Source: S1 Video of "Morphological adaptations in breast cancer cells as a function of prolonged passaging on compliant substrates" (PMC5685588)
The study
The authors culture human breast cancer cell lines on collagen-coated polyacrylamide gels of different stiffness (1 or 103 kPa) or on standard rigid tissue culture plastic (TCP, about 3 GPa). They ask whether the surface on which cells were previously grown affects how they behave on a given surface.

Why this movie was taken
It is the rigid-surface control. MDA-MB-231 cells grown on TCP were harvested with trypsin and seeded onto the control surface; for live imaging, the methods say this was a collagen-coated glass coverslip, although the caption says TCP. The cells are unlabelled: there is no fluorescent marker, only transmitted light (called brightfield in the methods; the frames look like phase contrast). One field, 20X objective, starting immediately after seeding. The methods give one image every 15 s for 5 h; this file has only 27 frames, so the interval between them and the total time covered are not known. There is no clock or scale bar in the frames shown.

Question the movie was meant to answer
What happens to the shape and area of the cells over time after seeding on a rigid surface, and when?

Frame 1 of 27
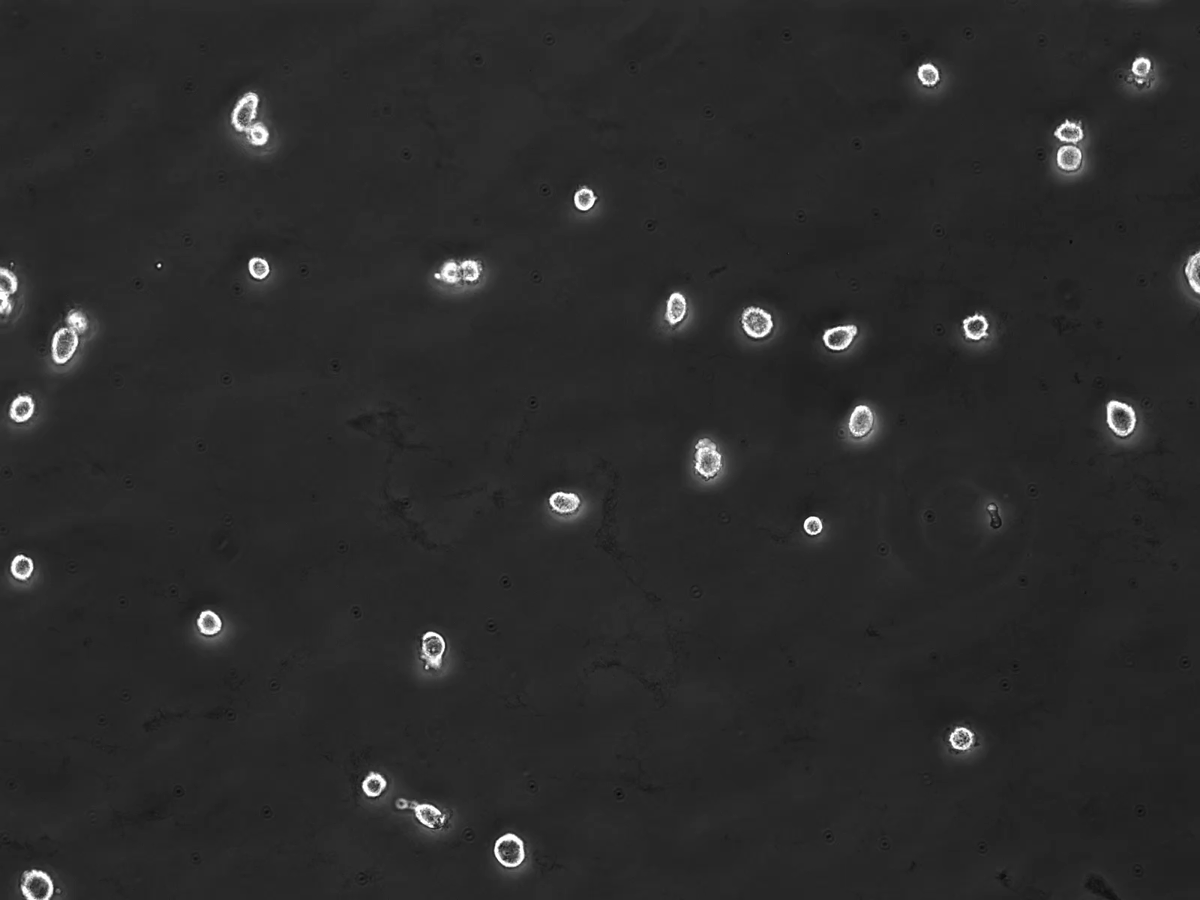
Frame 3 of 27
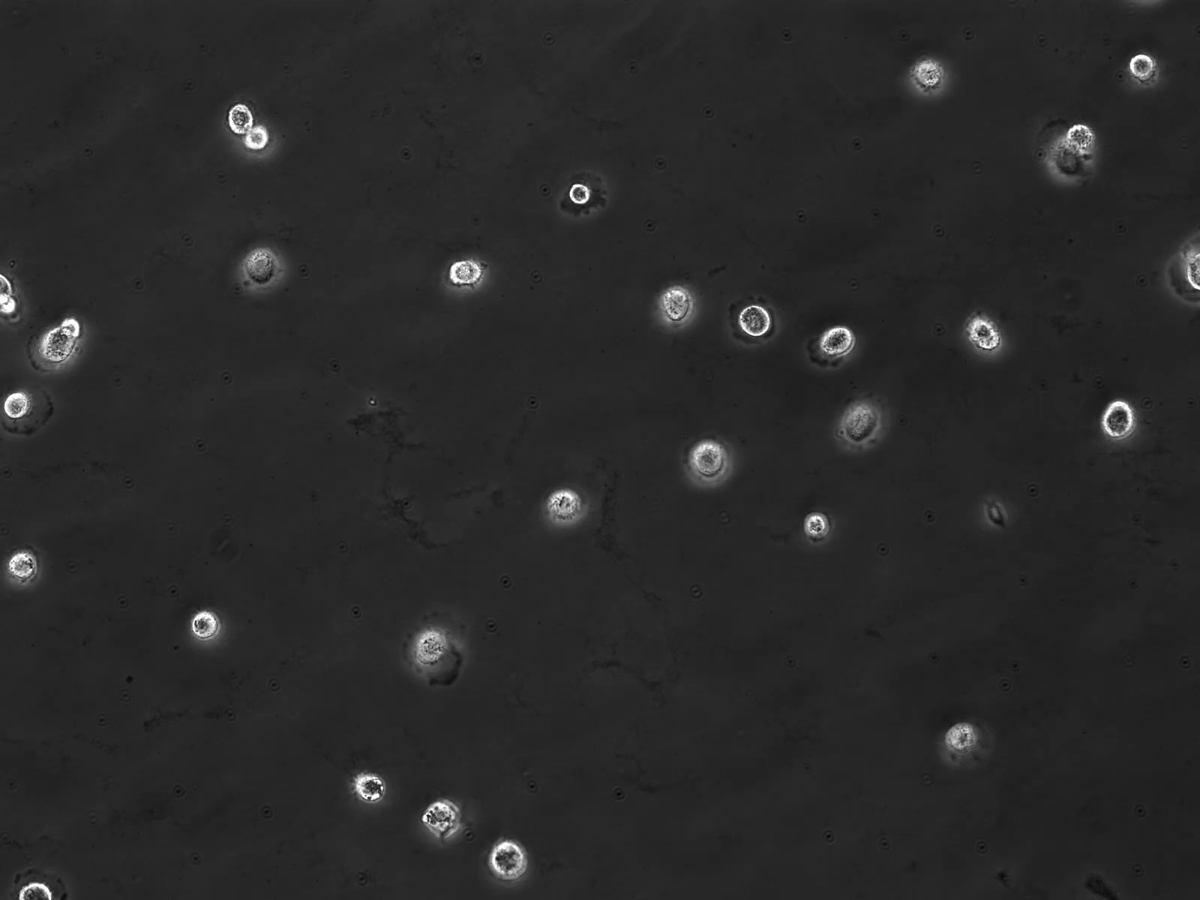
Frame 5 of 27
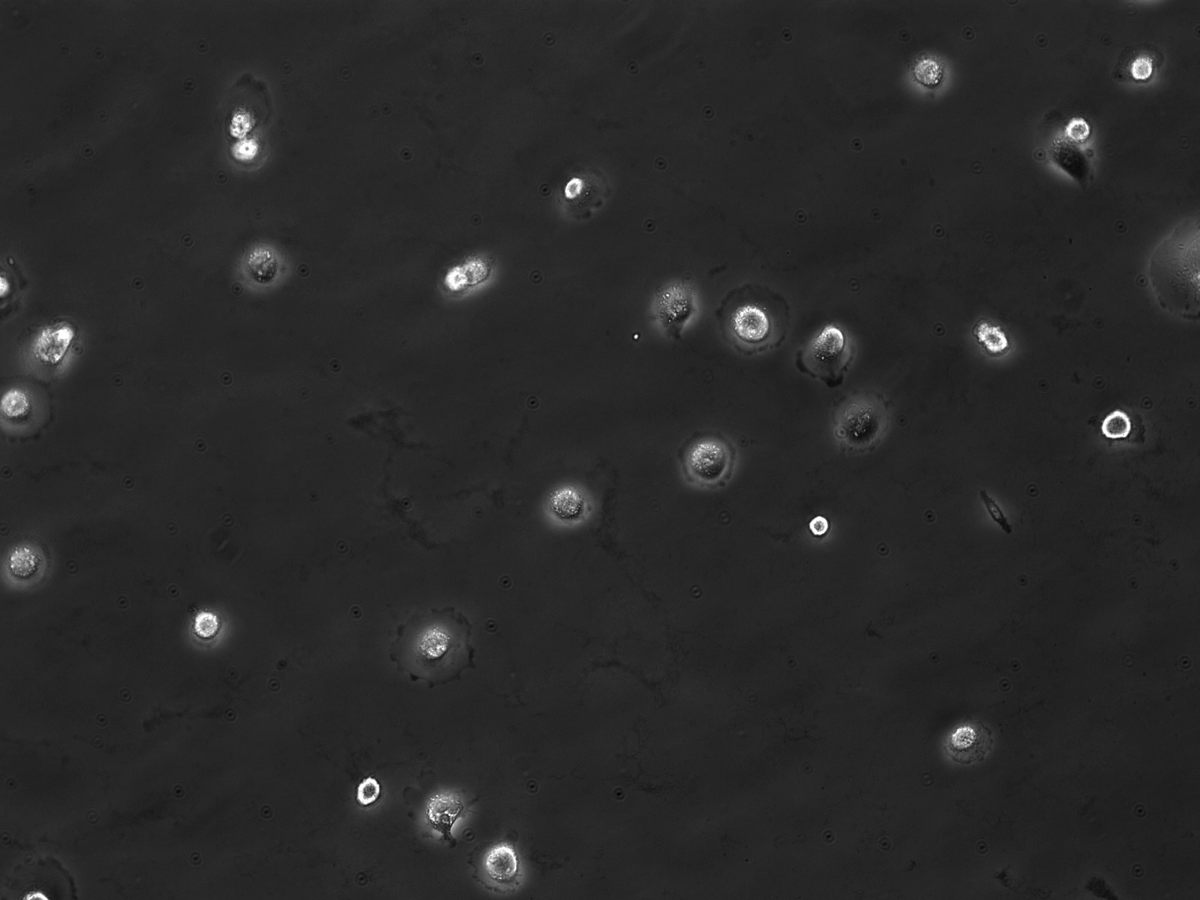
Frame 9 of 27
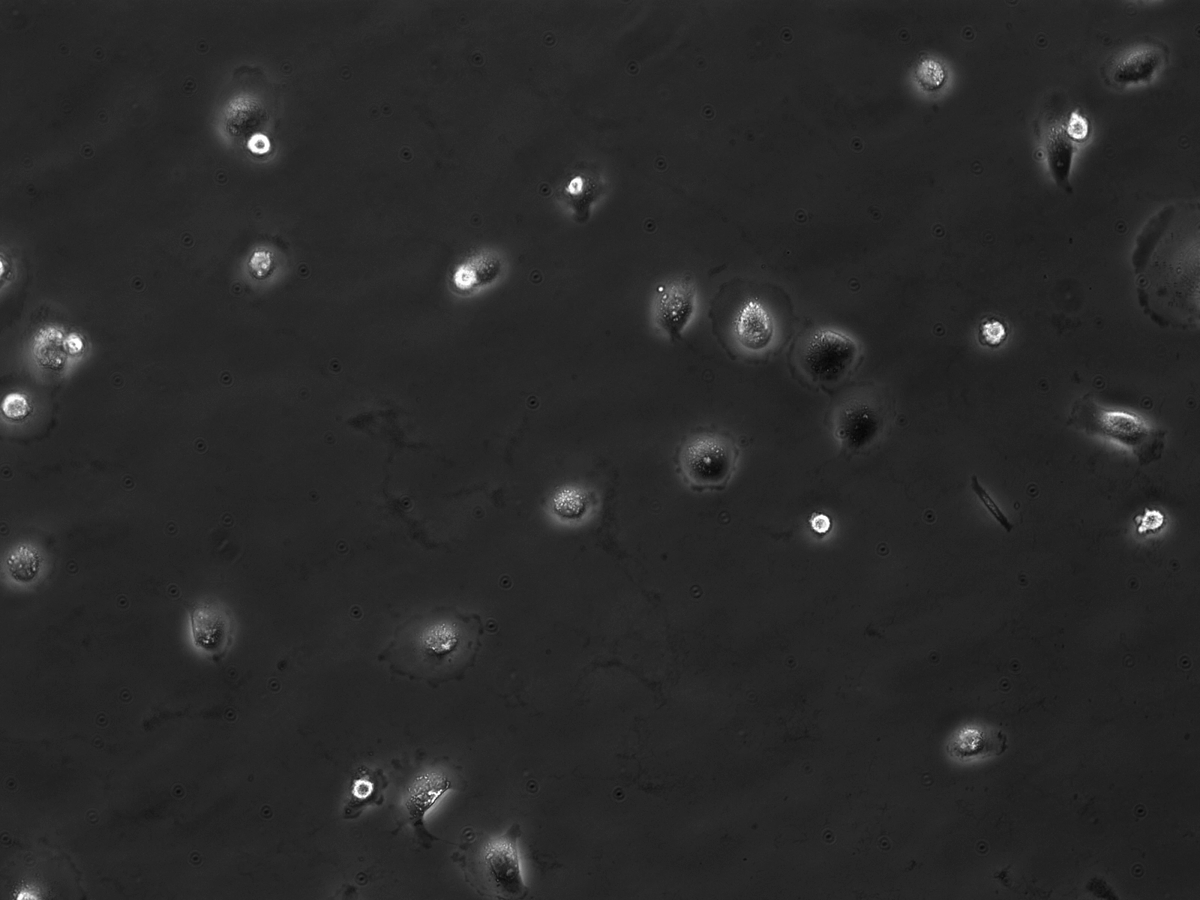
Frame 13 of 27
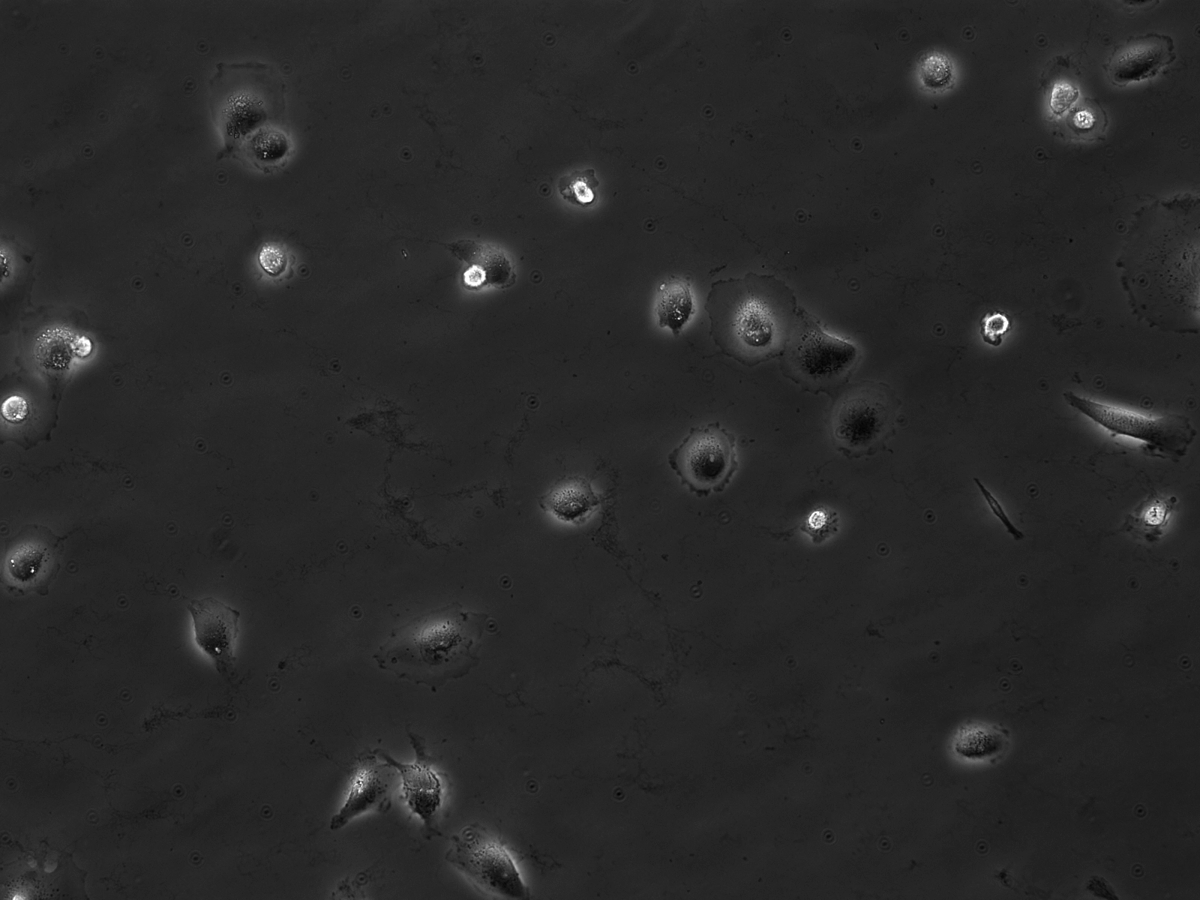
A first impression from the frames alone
A small dim dumbbell becomes a spindle and then a long, stable, halo-free rod. Seen: the body is much smaller than the cells, has no bright halo, becomes a spindle by frame 5, lengthens to a thin rod by about frames 15-17 and keeps nearly the same place and axis to the end. It shows no broad lamella, blebbing or migration. Inference: it may be an enucleate cytoplast or large fragment that keeps enough actin, adhesion and perhaps microtubule organisation to polarise, but locks into one axis while whole cells keep changing theirs.

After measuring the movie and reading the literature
Small cell fragment stretches into a rod
In a film of freshly seeded breast cancer cells, one small body lands, flattens and stretches along one line into a thin rod more than three times its first length; it behaves like a living piece of a cell, but no stain shows whether it has a nucleus.

The tests that would settle this, a nuclear stain and a cytoskeleton stain, cannot be run on this film, and there is only one example.

When MDA-MB-231 cells are loosened with trypsin and reseeded, they land round, flatten and often turn long. One small dim body does something similar. It starts as two lobes, 29 by 11 px, is a spindle 50 px long by frame 5, a rod 94 px long by frame 17 and 102 px long and 7 px wide at the end. Both ends move out, the axis holds within 5 degrees from frame 4, and nearby marks do not move. It keeps a weak halo and still lengthens slowly after frame 17, so 'halo-free' and 'stable' need softening.

The paper's figures give 0.36-0.44 um per px and about 5 min per frame (inference): from about 10-13 to 37-45 um in some two hours.

What is it? Its starting volume is about one sixth of a median round cell, the rod has no bulge, and the tips keep changing. That favours a living cell fragment, perhaps without a nucleus. The margin is narrow: one small cell in the same field spreads broadly and is only about twice as large, so a tiny nucleated cell stays possible. Its area also rises only 2.2-fold, against about 4.7-fold for the cell population in Fig 9. A passive bar in S5 never lengthens, which speaks against debris; narrowing during growth speaks against a germinating spore.

Does it recur? A rod search finds this body in 7 of 8 sampled frames and no lasting rod in 0 of 5 other movies that would repeat it. One small body in S5 spreads into a spindle, then rounds up. Another small body here stays round.

The reader's idea that the fragment locks its axis while whole cells keep turning is not supported as a rule: 1 of 3 usable cells is nearly as steady, and the other two are too round to read well.

The passages of the paper that were read do not mention the rod, Fig 8A crops it out, and Figs 9 and 11 show no such body. Nucleus-free vesicles about 11 um across are known from this very line, and enucleated cells are known to spread and polarise. What is left is one unstained example of stretching into a lasting two-ended rod: real, modest, and a new case of a known kind.

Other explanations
(1) Very small whole cell, or one with a small or compact nucleus flattened in the rod: 18%. For: cell-like behaviour; small spreading cells exist in the field. Against: about 45% of the volume of the small spreading cell measured, and no bulge. (2) Passive fibre, collagen or debris settling or unfolding: 5%. For: dim, straight, does not migrate; settling could explain frames 1-4. Against: area 424 to 715 px2 and two-ended growth over 20 frames with changing tips; 1 passive bar in S5 keeps its length and only defocuses. (3) Germinating spore or other contaminant: 5%. For: dumbbell start, thin rod. Against: it narrows while lengthening, tips splay, growth slows, no second one found. (4) Passive rolled-up lamella from a neighbour: 2%.

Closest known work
Nearest, opened at passages: PMC11906356, blebbisomes: large vesicles released by cells including MDA-MB-231 (mean 10.9 um), with organelles and actin, no definable nucleus. Same: cell line, size, no nucleus (only inferred here). Differs: defined by blebbing; the passages read do not describe stretching into a rod. PMC7500557 (opened at passages): enucleated REF52 and HT1080 cells reseeded with trypsin spread fully in 3-5 h; cites polarisation without a nucleus. Differs: made by drug and centrifuge. PMC12341899 (opened at passages): enucleated amoebae move; its discussion says enucleated fibroblasts and endothelial cells polarise and migrate in 2D. Not opened, abstract openings only: PMC6310885 (whole cells spread isotropically or anisotropically, fast then slow) and PMC4552846 (anucleate Dictyostelium fragments bleb). PMC5839789 and PMC350341, cytoplast and microplast leads from memory, were not in the collection: untested. What is left as new: one unstained example of a small body of this line extending into a lasting two-ended rod.

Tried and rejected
Stage drift (static marks). Phase-correlation drift rejected: its box held changing content, while matched marks did not move. Passive look-alike in S5: no growth. Granular flat body in S2: arrives late and keeps its shape, probably debris. Small round body near (813,525) in the main movie: stays round with a ruffled fringe, so small size alone does not give a rod. Axis-locking contrast: fails for 1 of 3 usable cells. Nucleus exclusion by size: weakened by small spreading cells. 'Whole spreading programme' (my earlier wording): withdrawn, area gain is 2.2-fold against 4.7-fold. A first run of the rod search gave no output and was redone. Searches for spontaneous elongated tumour-cell fragments gave no match.

